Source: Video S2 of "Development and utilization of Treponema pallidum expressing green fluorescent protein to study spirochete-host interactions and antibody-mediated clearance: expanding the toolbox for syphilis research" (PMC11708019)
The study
The authors transformed the Nichols strain of Treponema pallidum subsp. pallidum, replacing the tprA locus with either a GFP gene plus a kanamycin-resistance gene (gfp-kanR) or, as a control, the resistance gene alone (kanR). The bacteria are grown together with Sf1Ep rabbit epithelial cells under low oxygen, in medium with kanamycin.

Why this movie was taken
It is part of the basic check of the transformed strains, viewed by epifluorescence microscopy. It is a single panel, green on black. The caption names the kanR control, which carries no GFP, yet the frames show green elongated objects. The file may really be the companion GFP strain movie (Video S1), or the green may be a display colour; this is unsure. In the GFP strain, green reports GFP made constantly by the bacteria. The bacteria are probably in suspension after release from the host cells, but this is not stated for the movie. No time stamp, frame interval or scale bar is given.

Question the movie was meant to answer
Do the transformed bacteria move, and if so how, and is green signal seen in them?

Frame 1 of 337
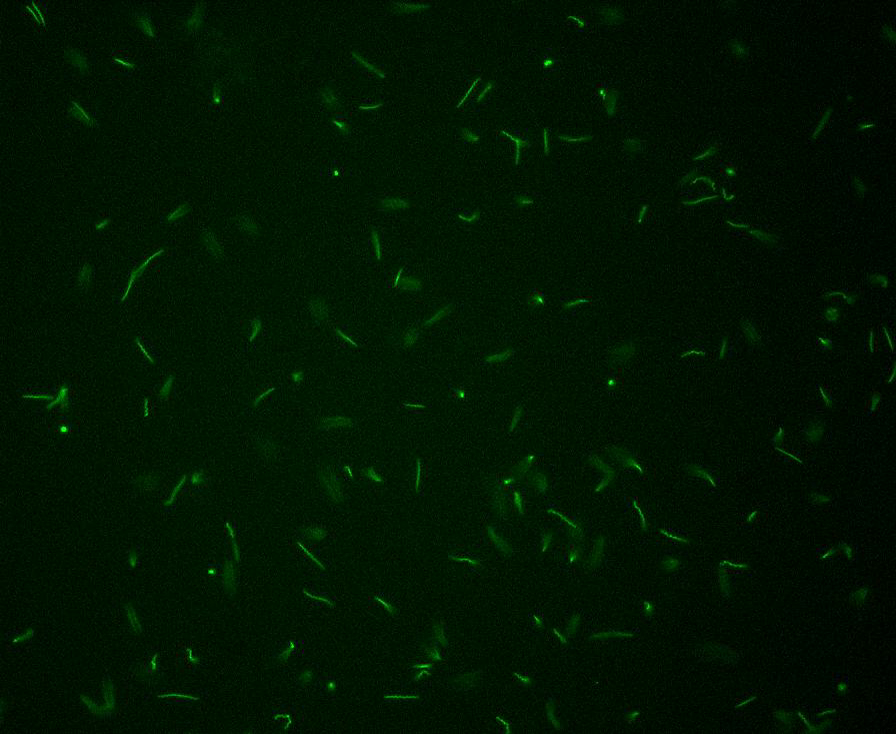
These are free *Treponema pallidum* cells, slender spirochetes whose motors sit inside the cell envelope. In work on this species, flagella anchored near both poles wrap around the cell cylinder within the periplasm. As they turn, they bend and roll the whole body, so a cell can flex, rotate and, in viscous or gel-like surroundings, bore forward. The movie tests whether cells still do this after the tprA locus has been replaced, and whether they carry GFP signal.

At the start, well over a hundred cells lie dispersed and mostly single, at many angles and depths. That fits a suspension released from the rabbit cells, since no epithelial outline or attached mat is visible. Sharp cells show fine undulations along their length, the spirochete wave, and several are curved, hooked or sharply bent, as expected of a flexible body. Many compact bright spots are probably cells seen nearly end-on, though rounded or damaged cells are possible. A few V- and Y-shaped figures could be touching or overlapping cells, or pairs still dividing.

Signal runs along whole cells, as soluble cytoplasmic GFP would. That is hard to reconcile with a kanR control lacking GFP, so strain identity stays open. One frame cannot show motility.

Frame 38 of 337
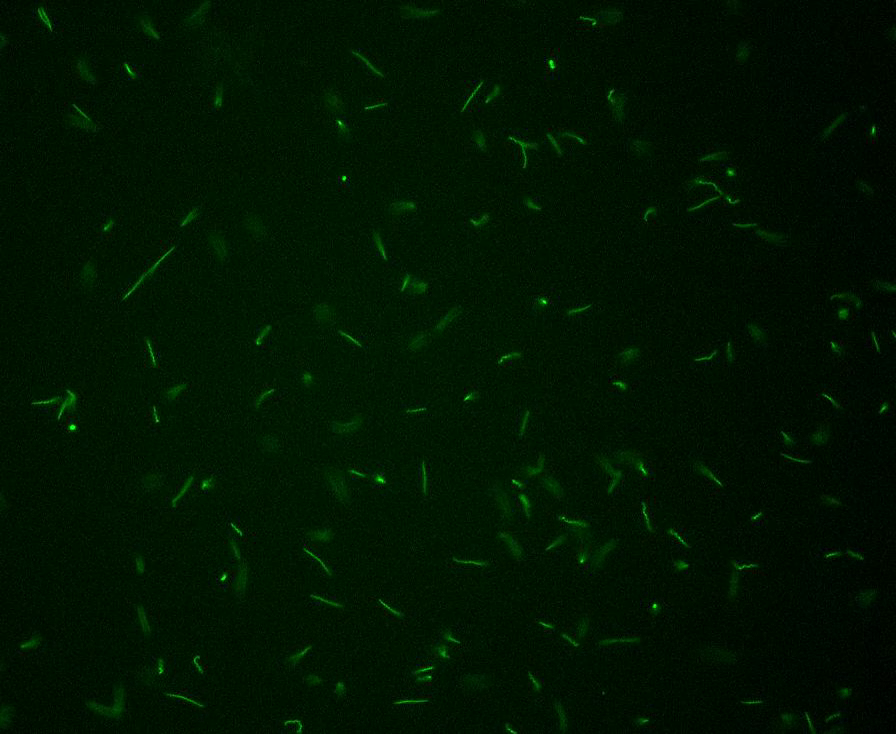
The cells are flexing and reorienting in place rather than swimming across the field. Nearly all shift by a similar small amount in the same direction, which points to fluid or stage drift; beyond that, I see no clear directed travel. Individual bodies do change shape. The longest cell, or end-to-end pair, loses its kink and straightens, while a long cell near the lower edge arches early on and then flattens again.

Bending that reverses like this is what periplasmic flagella would produce, and in other work *T. pallidum* in thin fluid often flexes and rotates with little net progress. Thermal buffeting could still explain much of the tilting, and without a frame interval the two are hard to separate.

One compact spot near the middle opens into a short rod, supporting the end-on reading for that cell. Others stay compact, so rounded cells remain possible. Signal persists along the cells, leaving strain identity unsettled.

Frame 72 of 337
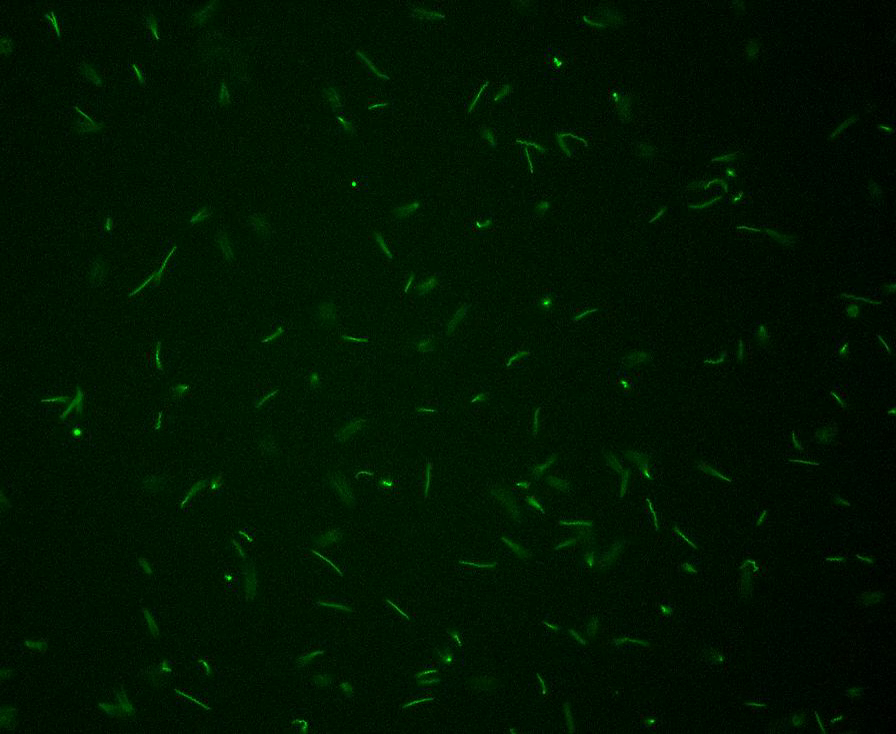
The cells keep bending and recovering without getting anywhere, and this interval makes a stronger case that flagellar motors are driving it. A short cell beside a bright spot, below the centre, bows, straightens, then curls into a hook. A nearby longer cell arches and flattens again within a few frames. Elsewhere, a hooked cell opens into a rod while another curls over at one end. Thermal motion can tilt a cell and may bend it a little, but deep folds that form and reverse this often make torque from periplasmic flagella the likelier cause; how stiff these cells are is not measured here.

The longest figure now hinges near its middle, having kinked and nearly straightened earlier, while each half stays fairly straight. That favours two cells joined end to end, perhaps late in division, over one uniformly flexible cell.

Most compact round spots shift slightly in the same direction as the other cells, but one toward the right stays fixed while neighbours move past it. It is probably a cell or round body stuck to the glass, so the shared displacement looks like fluid flow. Directed swimming remains unseen, as expected if thin fluid gives the cells little traction.

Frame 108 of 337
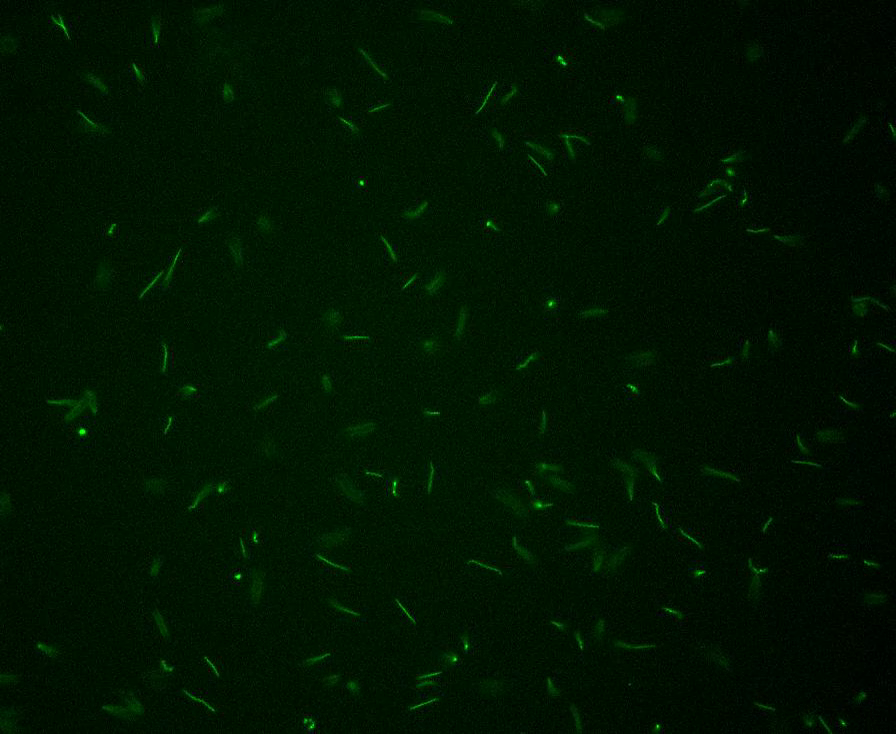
The cells go on flexing without travelling, while several apparent junctions come apart, so some were only neighbours touching or overlapping. The T-shaped pair in the upper middle opens into two separate, nearly parallel cells, and a pair near the right edge that looked end to end now has a gap. The longest figure also splits, its halves lying offset with their facing ends side by side. That confirms two cells there, but my late-division reading weakens: the final separation of daughters is possible, yet chance contact explains it as well.

Below the centre, the short cell straightens from its hook, bends again around frame 102, and reopens. The neighbouring bright spot puts out a curved tail, becomes compact again, then opens into a short rod, so it is a flexible cell that had been folded or seen end-on. Repeated bending still favours periplasmic flagellar torque. Most round spots keep the same slow drift as the other cells, while the fixed one toward the right still does not move, which fits cells carried by flowing fluid past a stuck body. None clearly swims.

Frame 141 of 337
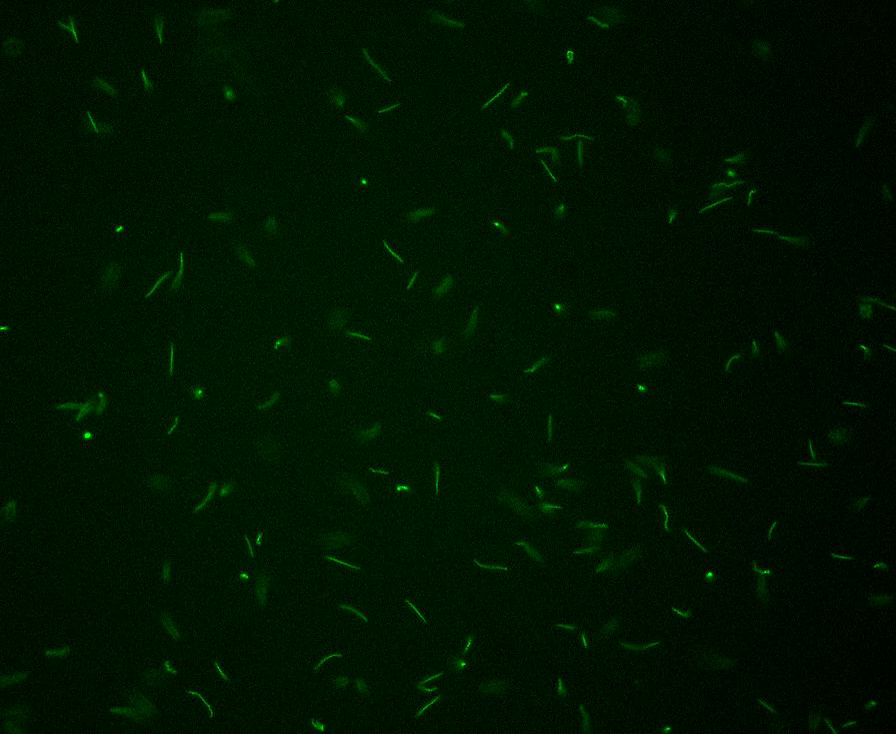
Flexing continues without net travel, and some cells now bend alternately to opposite sides. In the lower part of the field, one long cell arches around frame 113, straightens, then bows the other way by frame 130. Another, lower and to its left, flattens, arches by frame 120, bows oppositely only a few frames later, and arches again by frame 141. Periplasmic flagella could do this by bending the cylinder back and forth, or by rolling an already curved cell so its bend faces the opposite side; this flat view cannot separate the two. Either fits an active motor better than passive tilting alone.

Near the top, a bright object alternates between a short rod and a small ring, with its opening plain from about frame 131. As a rod it is no longer than about half a typical cell, close to the ring's own diameter, so it is probably one spirochete already closed into a loop and turning from edge-on to face-on, not a cell folding up here. In dark-field work, ring-shaped *T. pallidum* with the two ends joined occur in culture and in rabbit-derived material (PMC6020297). The two halves of the former longest figure stay neighbours but change angle independently, supporting two separate cells. Most cells still share the same slow drift, and none clearly swims against it, so the flexing yields little thrust here.

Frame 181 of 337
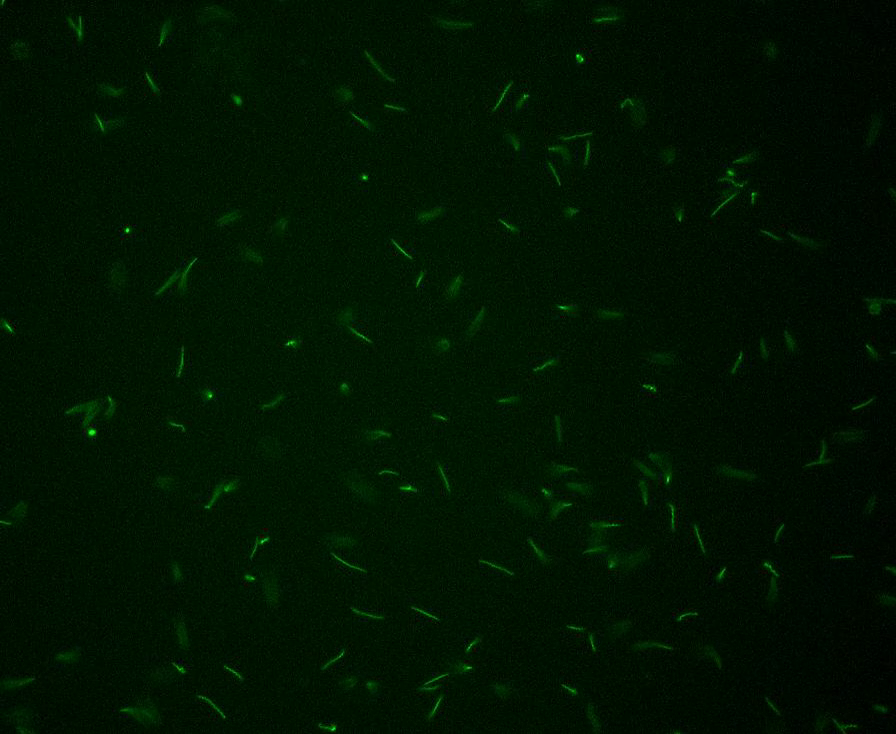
The cells keep cycling between bent and extended shapes without swimming. A long cell low in the field bows one way, kinks at its middle, arches the other way by frame 154, then flattens and flexes again. A curved cell right of centre instead passes through a shallow S and then stays nearly straight, so activity varies between cells. Periplasmic flagellar torque remains the likely cause, though rolling of a curved body could also reverse the visible bend.

Several compact bright spots become short rods, one of them beaded like a spirochete wave viewed along its length, while a short rod on the left shrinks to a dot. Many dots are therefore cells tilting or folding, not permanently rounded forms. The looped cell near the top closes to a short bar around frames 161–171 and starts to open again by frame 181, as a lasting ring would when it rolls edge-on and back.

Two compact spots stay where they are over this interval while the other cells drift by about a quarter of a cell length. This favours fluid flow over stage motion, with those spots perhaps attached or at another depth.

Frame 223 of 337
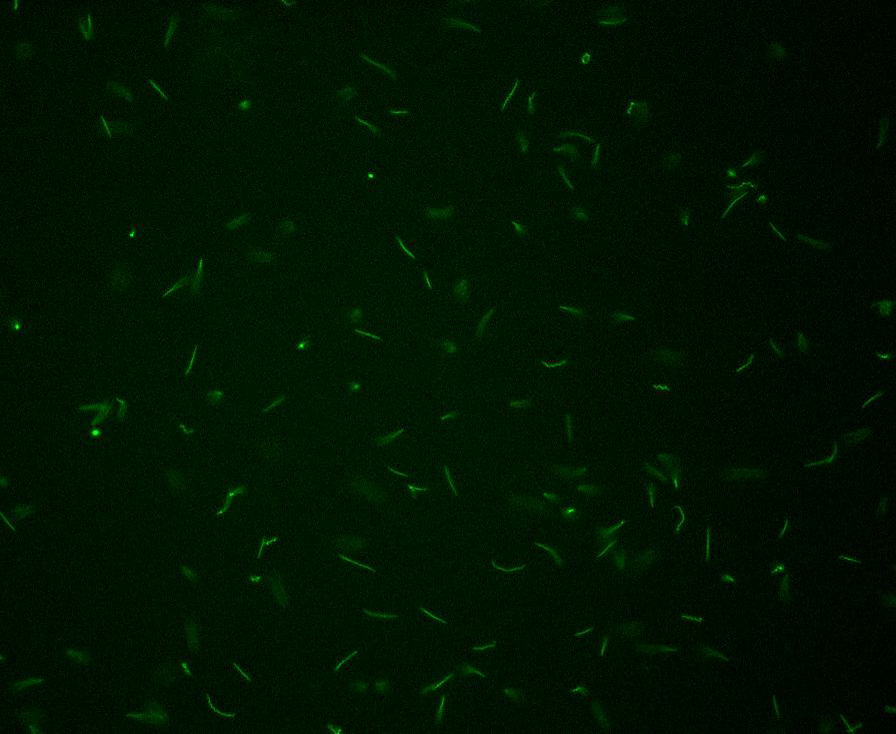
The cells keep bending one way and then the other without gaining ground. A long cell low in the field arches around frame 202, straightens, then bows into the opposite curve by frame 223. Another, near the lower left, bends into a deep hook, and a nearly straight cell right of centre curls into a C. Such deep bends still favour periplasmic flagellar torque.

The body wave also shows clearly: a short beaded cell right of centre now displays a regular zigzag, and others undulate more coarsely. In dark-field work, cultured *T. pallidum* shows regions of planar, flat-wave shape (PMC6020297), so rolling from edge-on to face-on could reveal it, though focus or active wave changes would too.

The looped cell near the top turns its opening into view by about frame 186 and keeps it visible, with little change in diameter, so the ring holds its shape as it turns. Toward the lower left, two pairs of cells that lay apart earlier now meet at their ends and look like hinged single figures; contact or overlap explains them. Several compact bright spots again lag the shared drift, and one sprouts a short tail, suggesting a tethered or folded spirochete.

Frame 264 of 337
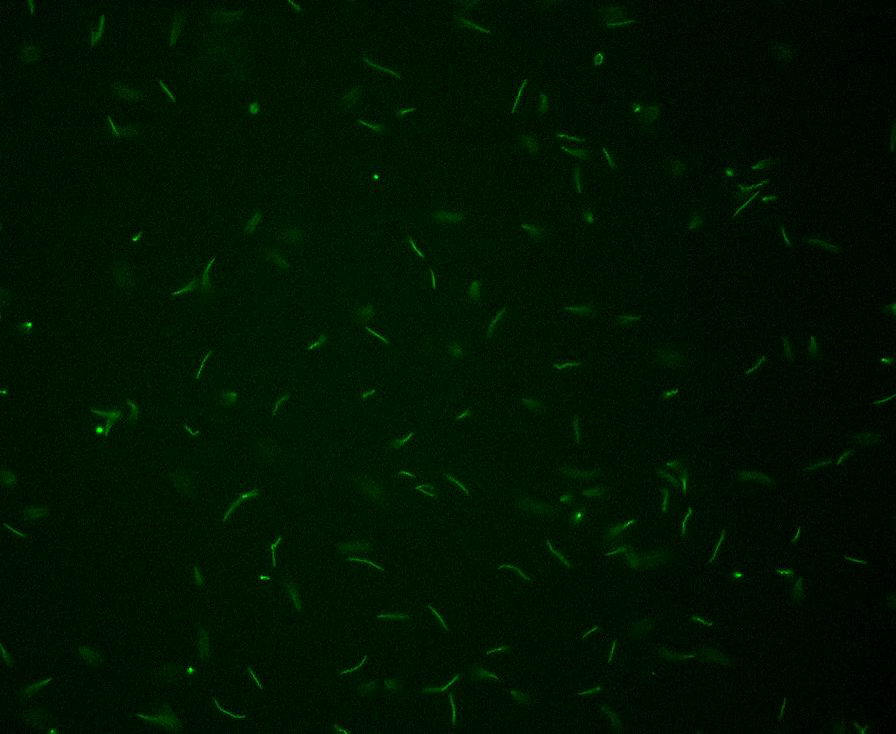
The cells keep flexing in place, and one of them shows a full reversal. The long cell low in the field goes from a bow through a nearly straight shape to the opposite bow by frame 264. The C-shaped cell right of centre uncurls into a shallow S, and the deep hook near the lower left relaxes. Periplasmic flagellar torque, rolling of curved bodies, or both could produce this.

In the lower left, a V-shaped figure opens progressively until about frame 257, then kinks again. Its longer neighbour alternately arches and straightens around a bright point. Both figures are pairs of cells that lay apart earlier and have since met at their ends, so the hinges are touching or overlapping neighbours, not daughters that have yet to separate.

A compact spot left of centre opens into a beaded rod, while a short rod at lower right contracts to a dot, so tilting or folding works in both directions. The ring near the top persists through this interval, suggesting a more stable loop. Two round spots still lag the shared drift, and no cell clearly swims.

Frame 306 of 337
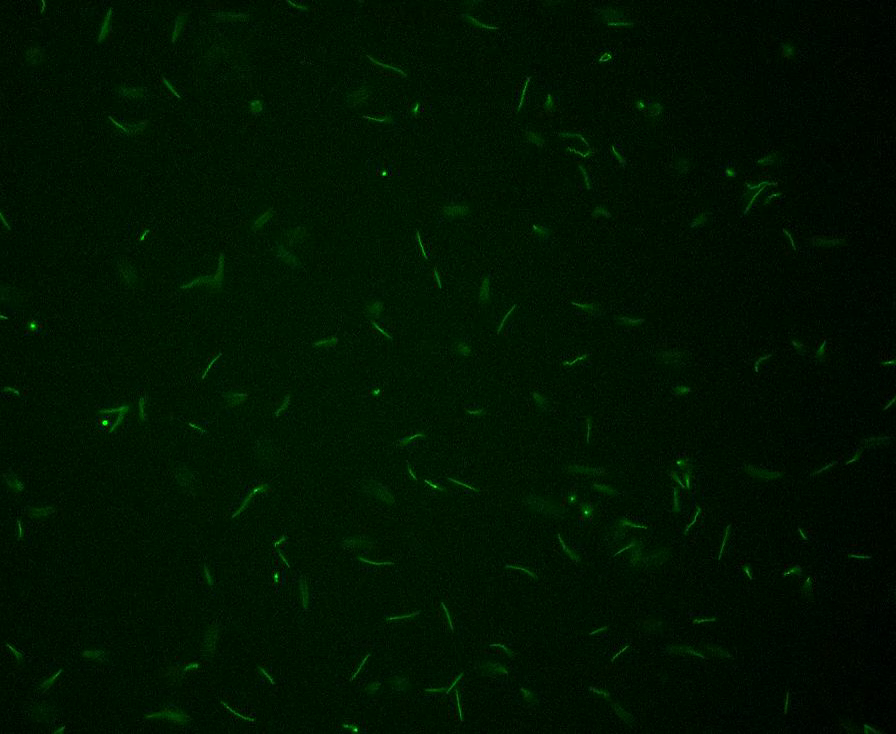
The cells still flex and turn without swimming, and folded bodies behave in two ways. Left of centre, below the middle, a cell doubled into a narrow hairpin closes up and becomes a short, nearly straight rod by frame 292, then stays that way. It may have unfolded, but since the rod is so short, the still-folded cell may have rolled edge-on. The ring near the top looks compact around frame 299, then shows its opening again, which fits a lasting loop tumbling in the fluid.

Active bending also continues: a small hooked cell at left straightens after frame 278, a straight rod toward the right curls at one end, and the long cell low in the field bows to the other side. Periplasmic flagellar torque remains the likely cause, with rolling contributing.

One bright spot at lower right opens into a short rod while a rod near the centre contracts to a dot. The slow shared drift still accounts for most displacement.

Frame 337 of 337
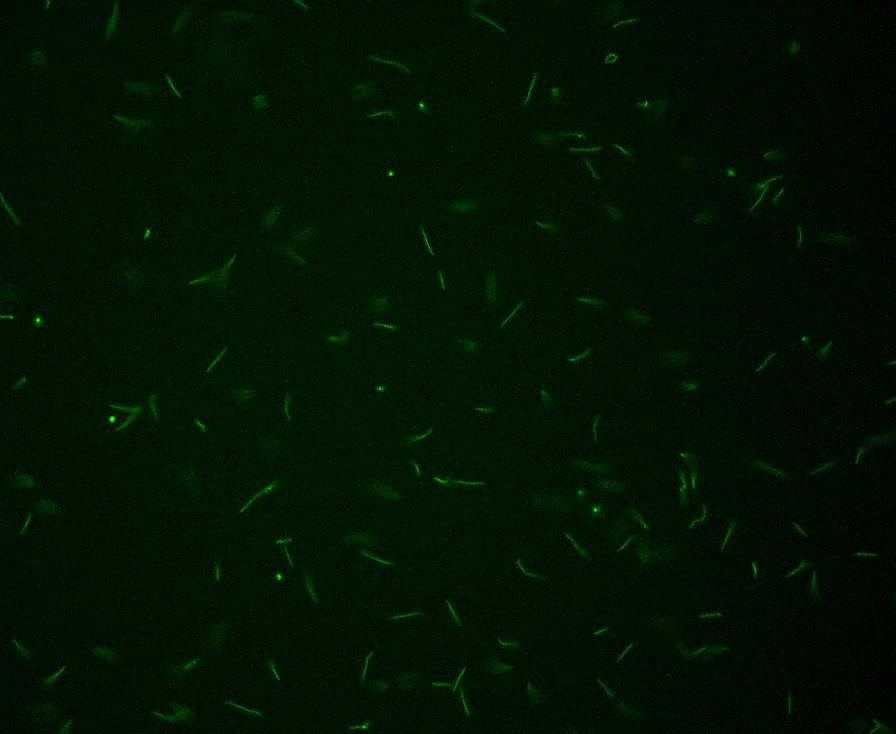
The cells end the movie still bending and turning in place, with no clear swimming beyond the slow shared drift. Below the centre, one cell folds into a strong arch around frame 327 and straightens within a few frames; another, to its lower left, reverses its bow into an L-shaped bend. Periplasmic flagellar torque remains the likeliest driver, with rolling contributing.

Near the top, a zigzag cell becomes an almost straight rod by the last frame, probably because its wave rolled edge-on, though real straightening is possible. The loop there turns its opening fully into view, still closed, while several short rods contract to dots. Two cells below the centre, separate before, now appear joined end to end, and the hinged pair at lower left comes apart again, both cautions against reading such figures as division.

The cells therefore remain flexible and probably motor-driven. Apart from the drift, which has carried them about two cell lengths in all, their centres only wander at random. Signal still runs along them but has faded by about a third since the start, as a bleaching fluorophore would. That favours GFP expression, but the movie alone cannot settle strain identity.

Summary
*Treponema pallidum* is a slender, flexible spirochete. In work on this species, flagella anchored near each pole turn inside the periplasm, bending and rolling the whole cell cylinder. Here, well over a hundred mostly single cells, probably freed from their host cells, flexed and reoriented throughout the movie while a slow common drift carried most of them about two cell lengths. One round spot stayed fixed while others passed it, so the drift looks like fluid flow. No frame interval is given, so times are frame numbers.

By frame 72 individual cells had hooked, straightened and hooked again. From about frame 113 some bowed to alternate sides, and a long cell low in the field repeated this through frames 202–264. Strong arches still formed and relaxed near frame 327. Periplasmic flagellar torque is the likeliest cause, with rolling of curved bodies and thermal motion contributing.

Many bright dots opened into rods and rods shrank to dots, so most were tilted or folded cells. The longest figure separated into two cells by frame 108, and other apparent junctions formed or parted between neighbours. Signal remained along the cells to frame 337 but faded steadily, by about a third.

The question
The movie answers partly. The bacteria do move: they flex, hook, straighten and turn, most clearly in frames 38–72, 113–130, 202–264 and around 327. I saw no clear swimming. With the drift removed, the typical cell centre wandered only about a tenth of a cell length in 40 frames, and its mean squared displacement grew in proportion to time, as in random wandering. Swimming of *T. pallidum* in liquid is slow even when present, about 2 µm/s (PMC7225975), and thin fluid may give the cells little traction. The unknown viscosity and frame interval and the lack of a killed-cell control leave active and thermal motion incompletely separated.

Signal runs along the cells throughout. Its steady fading fits a bleaching fluorophore: a companion movie captioned as the GFP strain from rabbit testes (Video S4) fades at a similar rate, while the greyscale file captioned as the cultured GFP strain (Video S1) does not fade. That favours GFP-expressing cells here, though slow loss of focus could add to the fade. The labels conflict, however: this same recording also appears, in greyscale, as the file captioned wild-type bacteria from rabbit testes (Video S5). At least one label must be wrong, so neither the strain nor the source of the cells is certain, and the movie cannot serve as a control without GFP.

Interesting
1. One cell near the top is a closed ring. Its opening shows at about frames 36, 131–151, 186–291 and 306–337, and between these it looks like a short bar, as a ring seen edge-on would, so it was probably looped from the start. Rings with the two ends joined are known in cultured and rabbit-derived *T. pallidum* (PMC6020297). The loop is well supported; what holds it closed is a guess, for example self-adhesion or damage. A viability dye and tracking of single loops, with electron microscopy, could test it.

2. A group at left begins as three cells near a bright round body. The curved cell parts from it by about frame 157, while the other two stay together as a V to frame 337. The round body reaches the tip of one arm around frames 229–277 and later lies between the arms. This could mean adhesion, entanglement, or late division for the V. The association is fairly sure; contact is not, since depth is unresolved. Three-dimensional imaging with membrane and DNA dyes would help.

3. Some cells bend repeatedly while others stay nearly straight, as by frame 181. This could reflect differences in motor activity or energy state, or merely viewing angle. Confidence is low to moderate. Tracking curvature in three dimensions with a membrane-potential dye, before and after an uncoupler, and in methylcellulose, would test this.

